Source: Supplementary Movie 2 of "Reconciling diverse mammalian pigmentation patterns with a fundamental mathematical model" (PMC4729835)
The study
The authors film melanoblasts, the embryonic precursors of pigment cells, in cultured mouse embryos and embryonic skin, and use the measurements to build a computer model of how these cells populate the skin of the trunk.

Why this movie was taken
It is one of two movies (1 and 2, sharing a caption) showing melanoblasts in the dermis, on the dorsolateral pathway, at embryonic day 11.5. A whole embryo was set in agarose with the dorsal flank pressed against a gas-permeable membrane, kept at 37 °C and imaged by confocal microscopy with a ×20 objective. Melanoblasts are labelled with EYFP (shown yellow) using Pmel::CreERT2 and R26R-EYFP, with 4-hydroxytamoxifen given to the mother at E10.5. No mutation or drug under test is mentioned. The grey background is not explained, but is probably a transmitted-light image. Single panel; one frame every 5 min, clock from 0 to 1080 min (18 h). The arrow marks the dorsoventral axis (D, dorsal, lower left; V, ventral, upper right). Scale bar 100 µm.

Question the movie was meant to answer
How do the labelled melanoblasts behave over time at this stage, and how does any movement relate to the dorsoventral axis?

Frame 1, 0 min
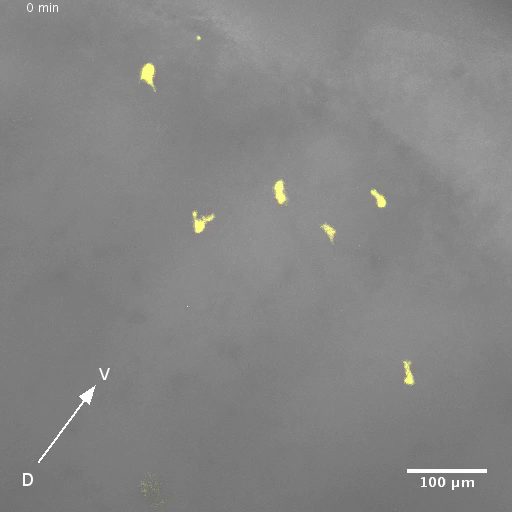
Melanoblasts, the neural-crest-derived precursors of pigment cells, are spreading through the embryonic trunk dermis as scattered single cells. From other work, they leave the dorsal neural tube, travel the dorsolateral pathway beneath the surface ectoderm, divide as they spread, and later enter the epidermis and hair follicles; Kit signalling supports their survival and dispersal. They crawl through the mesenchyme by extending and retracting actin-based protrusions.

Tamoxifen at E10.5 let Cre switch on EYFP permanently in Pmel-expressing cells and their descendants. Recombination is probably incomplete, so the dark dermis between labelled cells may hold unlabelled melanoblasts as well as fibroblast precursors. EYFP reports lineage and cell shape, not pigment production.

Six clear melanoblasts are present, roughly 30 µm long and mostly tens of micrometres or more apart, so they are not advancing as a cohesive sheet. Several are elongated or bear processes, as expected of motile cells: one has two arms, one of them pointing ventrally, while another extends a thin process across the dorsoventral axis. Shape therefore shows no shared heading, and one frame cannot reveal movement. The film will test whether ventral spread comes from directed migration or from undirected wandering combined with proliferation and tissue growth.

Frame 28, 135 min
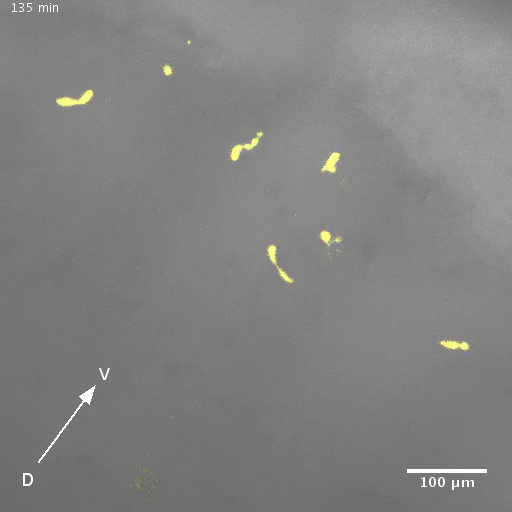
The melanoblasts are crawling independently, and one has divided. The largest cell rounds up by 20 min, the shape of mitosis, and two daughters lie touching at 45 min. They regain processes and part until they are about 120 µm apart, one moving mainly dorsally by over 70 µm, the other about 40 µm along the flank and slightly ventrally. Division thus adds cells, and separation spreads them; contact repulsion could help but is untested here.

The others share no heading. One travels about 100 µm ventrally in 90 min, then slows, while a near neighbour moves dorsally, first sending out a long process that it later withdraws. Another barely shifts despite extending and retracting fine branches. The most isolated cell migrates about 90 µm in 45 min, then reverses after a process appears at its opposite end, suggesting that it built a new front and repolarised. These displacements far exceed the roughly 10 µm background drift, so the motility is active. So far this favours wandering plus proliferation over a strong ventral cue, but the cells are few.

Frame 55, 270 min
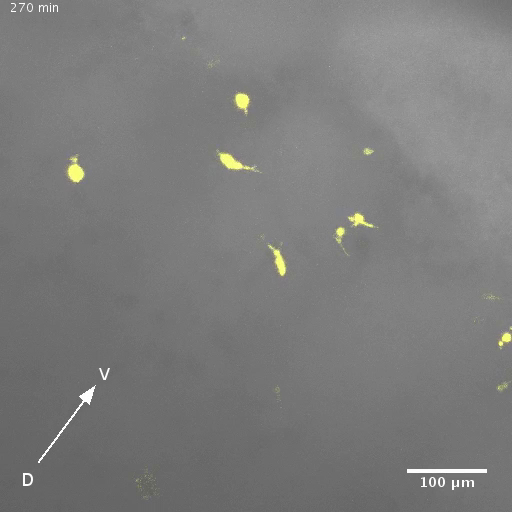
A second melanoblast has divided, while its neighbours keep crawling on unrelated headings. The cell that earlier branched without moving is fully round at 180 to 190 min, furrows by 195, and by 225 is two bodies; the ventral one sends out a process while the two are still joined. By 270 both bear processes, as expected of live daughters rather than fragments. They remain only about 27 µm apart, so separation is slower than after the first division.

One daughter of the first division covers about 140 µm, dorsally and then back along the flank, before stalling near 250 min; its sister has shrunk and faded from view since 135 min, probably by leaving the imaged depth. Another melanoblast goes about 50 µm dorsally, then turns and runs about 100 µm along the flank. Two others make modest net ventral progress, one reaching the field edge, while a fifth repeatedly rebuilds processes on different sides and goes almost nowhere. Protrusive activity therefore does not guarantee displacement; a persistent front is probably needed. Runs, turns and pauses again favour wandering over strong ventral guidance.

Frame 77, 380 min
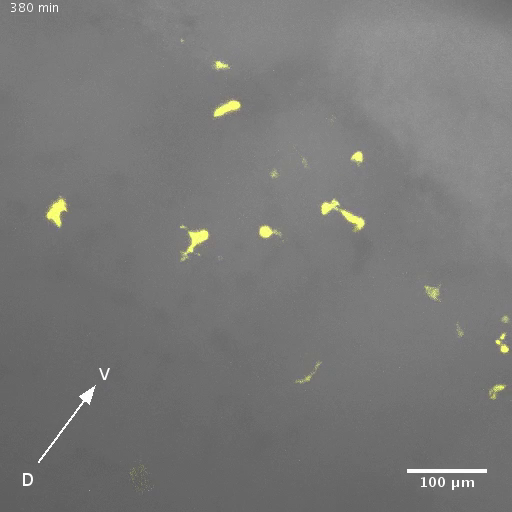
Two melanoblasts meet and then part, the first encounter here between cells not just born together. One crawls dorsally while the other advances against it; they touch end to end at 305 min and lie side by side at 325. The first then moves off dorsally, leaving them about 85 µm apart by 380. The second rounds up, withdraws the process facing its partner and grows one on the opposite side. This resembles contact inhibition of locomotion, known in neural crest (PMC4552721), but one encounter cannot prove it.

The sisters of the second division weaken any idea of lasting repulsion: they separate to nearly 60 µm, then one stretches back to touch, or almost touch, the other.

The surviving visible daughter of the first division leaves its rounded state without dividing, runs dorsally, then doubles back. A cell that had sat still for over an hour sends out a process at 345 min and its body follows, so protrusion leads displacement. At the field edge, the melanoblast that began the film isolated breaks into three rounded bodies of unequal size by 335 min, which then hardly move; this is probably fragmentation and perhaps death, though no death marker is present. Dimmer cells becoming visible are probably moving in depth. Dorsal runs again argue against strong ventral guidance.

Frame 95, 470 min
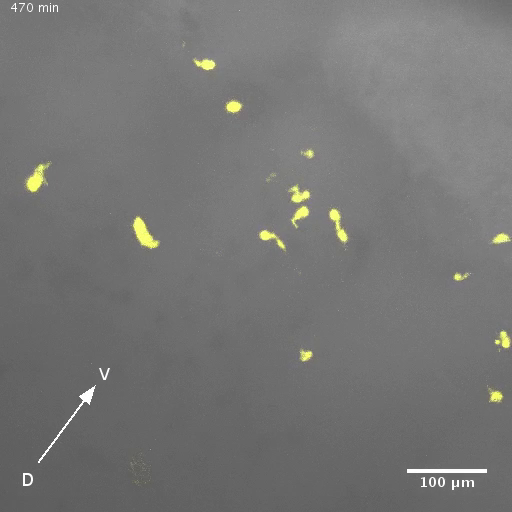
The melanoblasts keep crawling on unrelated headings, and contact has different outcomes. The sisters from the second division press together or overlap by 410 min, then part by 425 and lie nearly 50 µm apart at 470. Meanwhile another cell runs over 80 µm dorsally and meets one sister around 440; they remain beside each other half an hour later. Two other cells converge near 425 min after moving ventrally, and then one runs on, reaching about 70 µm from the other. Contact may thus redirect cells, but does not reliably repel them.

The cell that polarised away from its earlier partner holds a process there, stretching the whole cell to as much as 50 µm, yet its body hardly moves; probably the process lacks traction or the rear fails to release. Its partner keeps leaving along the flank, then turns dorsally into a new protrusion.

One melanoblast has been compact and nearly round since 410 min; it puts out a thin process and has not divided. Simultaneous dorsal and ventral runs again argue against a strong shared cue.

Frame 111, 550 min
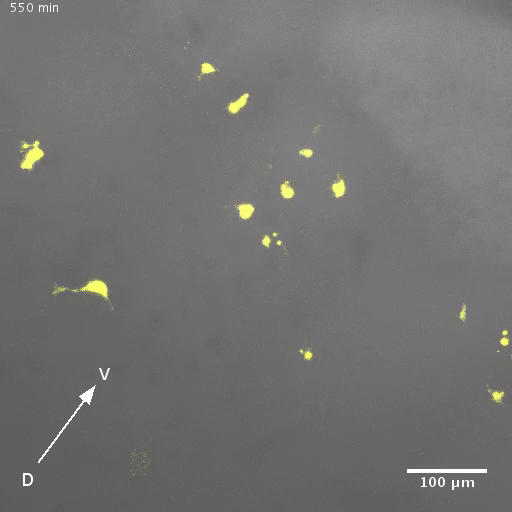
The melanoblasts keep migrating on unrelated headings, and the pair that had stayed together now separates. After about 495 min one runs dorsally, and its former neighbour retreats the other way with a ventral process leading, leaving them nearly 60 µm apart by 550. Contact here delayed dispersal rather than preventing it.

Protrusion again predicts direction. The cell next to this pair sends a process ventrally and its body follows, while an isolated daughter of the first division swings its process around before its body finally shifts. The largest cell travels about 90 µm dorsally, then forks into two processes, probably competing fronts.

The compact cell becomes fully spherical from about 485 to 510 min, then elongates and has not divided by 550; this could be a pause in migration or the start of an unusually slow division. The sedentary cell that had polarised away from its partner loses its continuous process, leaving separate dots, while its visible body shrinks to less than half its earlier area. Fragmentation is likely, although a beaded process too thin to detect or partial loss in depth could contribute. Opposing runs still offer no support for strong ventral guidance.

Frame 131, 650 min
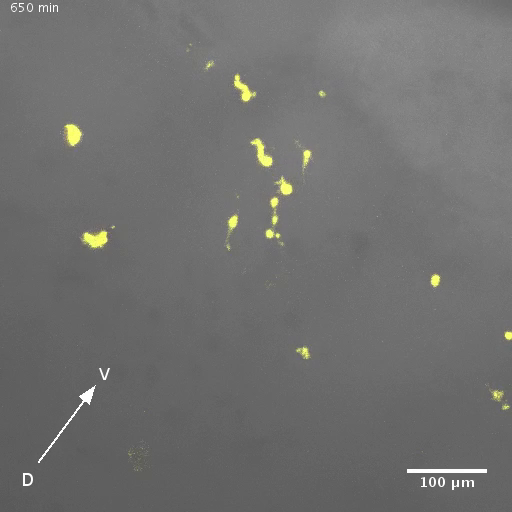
A third melanoblast has divided, again feeding dispersal. The central cell is fully round at 565 min, stretches into two lobes by 585, and its daughters, both with processes by 635, have bodies about 50 µm apart at 650. They part roughly along the dorsoventral axis, but the ventral daughter stops beside a stationary neighbour. By 635 it sends a beaded strand back dorsally to the shrunken cell with detached dots, probably a thin process. Another cell, spherical an hour earlier, narrows into two near-equal lobes between 580 and 615 min but stays joined, so it may be dividing slowly.

A further cell runs about 100 µm, mostly along the flank, sliding past a small neighbour it touches from about 585 to 615 min. The larger body moves on and the smaller stays, so identities probably did not swap and contact did not turn it back.

The two largest cells each make a ventral run. The one that had forked first follows a process dorsally and along the flank, then repolarises and moves about 60 µm ventrally by 610; the other rounds up at 580, then moves some 70 µm, mainly ventrally. Shared ventral guidance is possible, but both had moved dorsally earlier, so chance reorientation still suffices.

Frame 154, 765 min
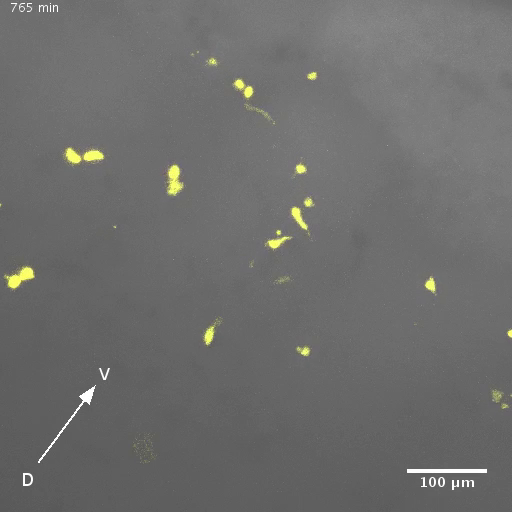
The two largest melanoblasts, the pair heading ventrally in the last note, now divide, so that shared heading did not last. One rounds at 670 min, elongates, rounds again by 725, then stretches and appears as two separate bodies at 765. The other runs about 100 µm, mainly dorsally, becomes fully round at 745 and is two-lobed at 765, probably finishing cytokinesis. Their large size fits growth before mitosis, and a cell can evidently migrate almost until it rounds up.

Another melanoblast follows its dorsal process for about 150 µm between 670 and 745 min, near 2 µm/min, then turns back behind a new ventral process. A third travels over 100 µm dorsally and along the flank and now has two lobes, but without a clear rounded stage division is unproven.

The cell that had narrowed into two lobes is two near-equal bodies by 665, which stay together, nearly immobile; a slow division is more likely than fragmentation, since little labelled area is lost. The ventral daughter of the third division draws its body dorsally into its beaded strand by 665, showing that the strand was a live process. It meets the small cell with detached dots, which dwindles to dots alone by about 765, probably fragmenting.

Proliferation continues, still without evidence of strong ventral guidance.

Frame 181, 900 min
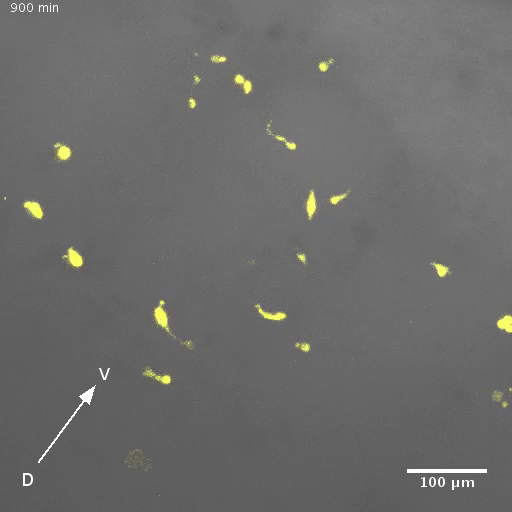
Division is turning back into dispersal. Of the two melanoblasts left two-lobed, the more dorsal separates by 790 min into daughters about 60 µm apart, one then leaving the field; the other resolves into one elongated cell with a process at each end, so its lobes did not mark division. The already separated sisters regrow processes and draw apart from about 30 to 80 µm.

That undivided cell becomes the strongest traveller, moving about 170 µm, mainly dorsally. It forks by 880 min, then keeps one long process, suggesting that one front won. Two melanoblasts overlap near 800 min and separate by 815; one runs dorsally, leaving them almost 150 µm apart at 900. Several dorsal runs coexist with small ventral shifts elsewhere, again arguing against strong ventral guidance.

The dots left by the shrunken cell fade and are gone by 850 min, which fits fragmentation and clearance, although loss in depth cannot be excluded. The two near-equal bodies stay together without visible processes for almost four hours, unlike the daughters that dispersed. They are probably inactive daughters of a slow division; their viability remains unknown.

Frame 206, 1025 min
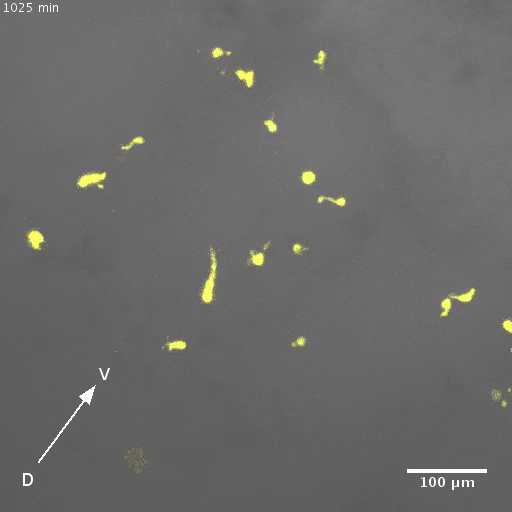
The melanoblasts keep repolarising, and more now make net ventral headway, though opposite runs persist. The long-processed cell first follows that process about 65 µm, mostly along the flank. By 985 min it has a new ventral process, which lengthens to about 60 µm as the body begins to follow; old front lost, new front built. Three others gain roughly 45 to 90 µm ventrally.

Two melanoblasts come almost into contact at 920 min, lie over 45 µm apart by 930 and about 80 µm apart by 940, one moving ventrally, the other dorsally. This fits contact inhibition, but their opposed headings may simply have carried them past each other. Near the field edge, a newcomer and a resident stay close, apparently linked by processes at 1025.

A dim beaded cell, a migrant distinct from the one that dwindled away, becomes compact by 940, then crawls about 90 µm dorsally, so its faint beads were probably a thin live process. One of the two long-immobile bodies elongates after about 910 min and touches its partner again, favouring live daughters over debris. Another cell leaves the field dorsally and along the flank. A brief ventral bias is possible, but not a field-wide one.

One central cell is now fully round; mitosis is possible, but rounding can also precede renewed spreading.

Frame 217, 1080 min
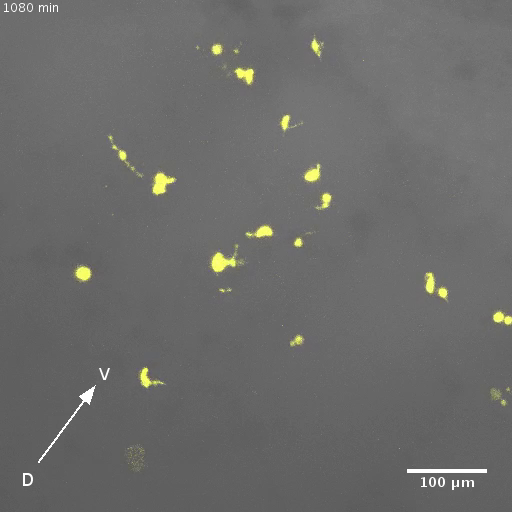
The melanoblasts end the film still crawling on unrelated headings. The long-processed cell flows ventrally into its process, briefly leaving a round rear joined by a thin neck; by 1070 min the rear has caught up, and the body finishes about 40 µm ventral, with small remnants behind. The rear probably needed contraction to release or squeeze through a tight gap. A large melanoblast travels almost 90 µm, mostly along the flank and partly ventrally, nearly touching a smaller cell around 1060 without turning back. Meanwhile another runs nearly 60 µm dorsally, so any ventral bias remains partial.

The round central cell regrows a process undivided, whereas a migrant rounds up after about 75 µm along the flank, its fate unresolved. The two cells linked near the field edge overlap, then separate by 1070. At the edge itself, a newcomer rounds up against a small sphere that is probably the remnant of the cell that fragmented there early in the film, so the two are unlikely to be sisters.

About three times as many labelled bodies are visible as at the start, through division, arrivals and movement in depth. Across the film, hour-long displacements average near zero along the dorsoventral axis. This favours undirected wandering plus proliferation over strong ventral guidance, although a weak bias cannot be excluded.

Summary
Melanoblasts populate the trunk dermis by combining individual crawling with division. Each cell extends a process and its body often follows; it then withdraws that front, pauses, or builds a new one elsewhere, as when the isolated cell reverses within the first 135 min. Runs reach about 150 µm (670–745 min, near 2 µm/min) and alternate with long stalls, so the cells remain scattered rather than forming a front.

Division interrupts migration only briefly. Cells round up, split, regrow processes and usually part: clearly at 10–50, 180–225 and 560–600 min and in two large cells around 725–790 min. Another cell may have divided much more slowly (485–665 min), its halves staying together. Some cells round and then resume crawling undivided. At least two cells appear to fragment, one at the field edge from about 305 min and one that dwindles to dots (490–835 min), so losses probably offset some of the gain.

Visible labelled bodies rise about threefold, from six. Five clear divisions would add only five cells, so arrivals, movement in depth and perhaps late EYFP accumulation probably supply much of the rest. From other work, melanoblasts cross the dermis and enter the epidermis and hair follicles mainly after this stage (PMC2265537).

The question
The labelled melanoblasts migrate actively, repolarise and proliferate, with no obvious common direction along the dorsoventral axis. The movie answers the behavioural part clearly and the directional part only partly. The largest cell runs dorsally by 550 min, it and another large cell make ventral runs by 650, then dorsal runs prevail among several cells by 900. From 900 to 1080 min several gain ground ventrally while another still runs nearly 60 µm dorsally. Hour-long displacements spread by nearly 30 µm either way but average only about 3 µm, slightly dorsal and indistinguishable from zero. This argues against strong ventral guidance and fits undirected wandering plus proliferation. Few cells, losses at the edges and movement in depth mean that a weak bias remains possible; drift-corrected tracking across embryos would be needed.

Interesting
Contact has inconsistent outcomes. One pair repolarises apart (305–380 min), whereas other cells linger or pass each other. Contact inhibition may be partial or depend on how cells meet; I am fairly sure of the variability, but not of the cause, since overlap can hide depth differences. Three-dimensional tracking against simulated non-interacting walkers, then ablating one partner, would test it.

Rounding has two fates, mitosis or renewed spreading (a large cell at 670–690, before its later division; a central cell at 1025–1080 min). The reversible form may be a pause in which polarity resets. The two fates are clear; the function is a guess. A third case, spherical at 485–510 min but in two halves only by 665, could be a delayed division. Cell-cycle and chromatin reporters, with exit directions measured, would test it.

Processes and bodies can uncouple: one cell holds a long process without advancing (380–470 min), and another's rear trails on a thin neck before catching up (1045–1070 min). Traction, rear contraction or tight matrix gaps could limit speed; but the first cell later shrinks to dots, so failing health may explain its stall. Imaging actin, myosin, nuclei, matrix and a death reporter while inhibiting myosin would separate these.

